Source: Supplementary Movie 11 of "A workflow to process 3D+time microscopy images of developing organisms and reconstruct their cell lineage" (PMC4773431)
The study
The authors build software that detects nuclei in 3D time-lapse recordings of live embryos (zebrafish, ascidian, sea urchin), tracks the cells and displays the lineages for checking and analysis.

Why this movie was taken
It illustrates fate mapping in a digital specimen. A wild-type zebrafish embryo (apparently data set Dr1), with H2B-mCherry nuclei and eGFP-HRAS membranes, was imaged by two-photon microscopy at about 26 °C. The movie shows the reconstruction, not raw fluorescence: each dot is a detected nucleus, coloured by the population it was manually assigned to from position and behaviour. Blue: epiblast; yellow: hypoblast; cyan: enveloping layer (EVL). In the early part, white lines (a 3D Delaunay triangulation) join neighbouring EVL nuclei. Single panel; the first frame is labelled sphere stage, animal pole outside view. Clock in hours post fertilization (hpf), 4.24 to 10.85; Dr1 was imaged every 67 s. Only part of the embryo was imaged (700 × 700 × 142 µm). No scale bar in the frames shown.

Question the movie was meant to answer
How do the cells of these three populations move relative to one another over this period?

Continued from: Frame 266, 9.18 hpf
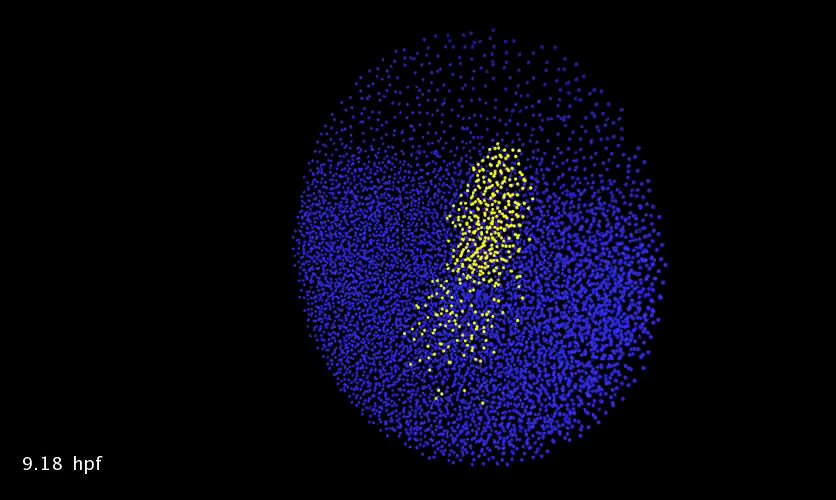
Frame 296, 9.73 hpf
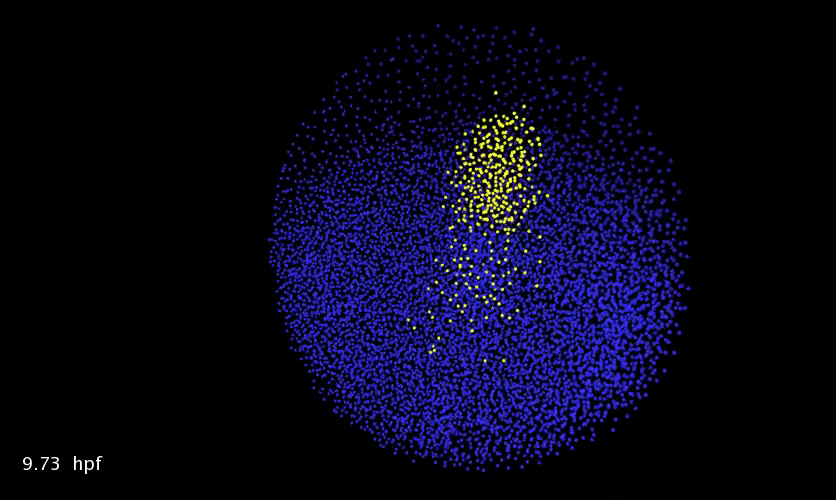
The leading hypoblast group, probably prechordal plate, slows at its front and becomes shorter and broader. Its rear gains over half as much again as its front, so cells are packing up behind the leaders; resistance as the group passes the front of the dense neural ectoderm could explain this, although the turning view adds to its width. One cell pulls slightly ahead from about 9.36 hpf without detaching a stream.

The axis is now extending as a whole. The trailing hypoblast cells move at least as far as the leaders, and epiblast-assigned nuclei along the midline move with them, while nuclei on both flanks lag and those at one outer flank move the other way. Such shear argues against drift of the whole embryo. Posteriorly, flank nuclei also shift sideways toward the midline, as in dorsal convergence and extension. The midline band may combine neural ectoderm with notochord precursors never assigned to the hypoblast.

Near the axis the boundary between dense and sparse epiblast now advances about as far as the hypoblast front, so the two layers travel together there and sliding is much less evident. By the stage labels of companion movies, this is probably past 90% epiboly.

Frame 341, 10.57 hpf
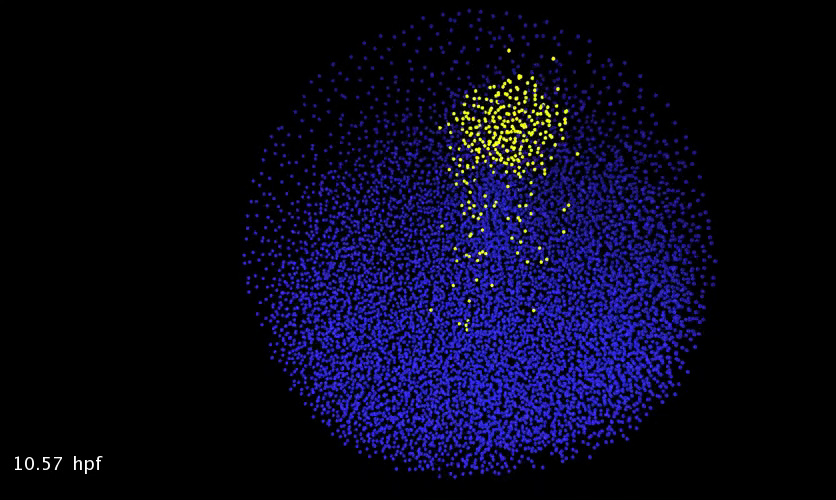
The leading hypoblast group, probably prechordal plate, rounds into a compact plate lying at the front of the dense neural ectoderm, under its sparse anterior border. Its front still creeps forward, more slowly after about 10.1 hpf, while its rear gains more, so the group shortens and broadens. Local rearrangement or sideways spreading could explain this, although the turning view contributes. The two cells just ahead remain isolated, with no stream following.

Behind it the axis keeps extending. Followers near the midline keep pace with the rear of the plate and only the most posterior ones lag, while a dense midline strip of epiblast-assigned nuclei moves forward just as fast. Nuclei to either side move less with distance, and those at one outer flank move the other way. This shear is real tissue movement, not drift. The strip may be neural midline, or notochord precursors that were never assigned to the hypoblast; hypoblast stragglers flank it but do not themselves draw together.

Posterior epiblast nuclei also converge sideways toward the midline, strongly from one flank, which helps keep the posterior dense as the anterior and flanks thin. Companion movies apparently of this embryo are labelled tail bud from about 10.15 hpf, so gastrulation is ending.

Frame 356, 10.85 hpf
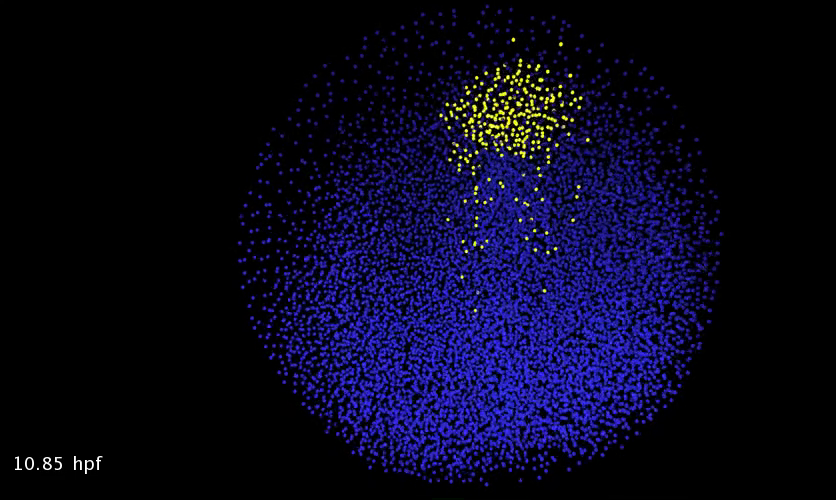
The leading hypoblast group, probably prechordal plate, is ending its migration as a compact plate that broadens across the midline. Its front gains only slightly and its rear a little more. Its width grows by about a seventh while the overall outline barely widens, so lateral rearrangement in front of the neural plate is plausible, though tilt of a curved surface may add to it.

Forward travel is now shared by the whole axis. The plate, the isolated cells ahead, the stragglers and the epiblast-assigned midline nuclei all move a similar small distance, so little sliding between layers is seen. Flank nuclei move less or the opposite way, and posterior nuclei still shift toward the midline. Slow convergence and extension explains this better than drift.

Several rear hypoblast nuclei vanish one by one within minutes, without joining the plate. Lost detection or tracks explain this best, so the thinning tail may partly reflect dropout. Epiblast stays dense posteriorly and near the midline. Companion movies apparently of this embryo are labelled 1 somite from about 10.7 hpf, so gastrulation is over and axis extension is continuing.

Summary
The zebrafish blastoderm is a sealed epithelial EVL over motile deep cells, resting on yolk. From 4.24 to about 5.6 hpf the EVL stays a continuous sheet whose followable nuclei keep largely the same neighbours while many divide within it, at least 18 in the first 14 minutes. By 5.4 hpf the deep cells line a hollow that a companion raw-data movie, apparently of the same embryo, shows to be yolk. From 5.70 to 6.09 hpf EVL and epiblast spread outward together. EVL display ends by 6.11 hpf.

Hypoblast-assigned nuclei first appear at about 5.70 hpf and form a dense cluster by 6.44, probably by migrating up from the dorsal margin below the imaged depth. They extend animalward as a tongue by 7.28 hpf, pause briefly near 7.7, then speed up and split into a cohesive leading group, probably prechordal plate, and looser followers by 8.66. The leaders are fastest to 9.18 hpf, then slow and round into a broad plate by 10.57-10.85 hpf. The epiblast thins anteriorly and converges toward a dense, forward-moving midline. Companion movies label this clock late shield from 6.1, tail bud from about 10.15 and 1 somite from about 10.7 hpf.

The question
The movie answers it well for hypoblast and epiblast. Between 6.44 and 7.28 hpf the hypoblast moves animalward while the surrounding epiblast stands still or spreads outward, and from 7.28 to 8.12 much of the epiblast moves against it. From 8.12 epiblast-assigned nuclei along the midline begin to follow, moving about as fast as the hypoblast by 9.73, while flank nuclei lag or move oppositely. This shear rules out simple drift as the main cause.

The EVL is answered only early. It does not mix with deep cells, and from 5.70 to 6.09 hpf it expands with the epiblast, with no clear slippage. It is not displayed during most hypoblast migration. The margin lies outside the imaged cap, so internalization and epiboly progress are unseen, and depth movements are unresolved.

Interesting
1. Axial epiblast-assigned nuclei switch from standing still or opposing the hypoblast before 8.1 hpf to travelling with it by 9.7. Friction from the prechordal plate, known in other zebrafish work [PMC12227548], could cause this. The switch is fairly certain, the cause is not, because unassigned notochord could make up part of the moving band. Separate the band by depth, then repeat with reduced E-cadherin in the prechordal plate.

2. The hypoblast splits into cohesive leaders and scattered followers, which later flank a dense midline strip of epiblast-assigned nuclei. Followers may include endoderm, and the strip may be unassigned notochord or neural midline. The split is fairly certain, the identities are not, and dropout thins the tail. Image *gsc*, *sox17* and *tbxta* reporters and check strip depth.

3. The leaders' speed changes: roughly double after 8.1 hpf, then slower after 9.2, when the rear gains on the front and the group widens. Followers may pack behind leaders that meet the front of the neural ectoderm. Moderate confidence in the speeds and shortening, less in widening because of tilt. Measure 3D speed, shape and neighbour exchange along the curved surface, using the membrane label.

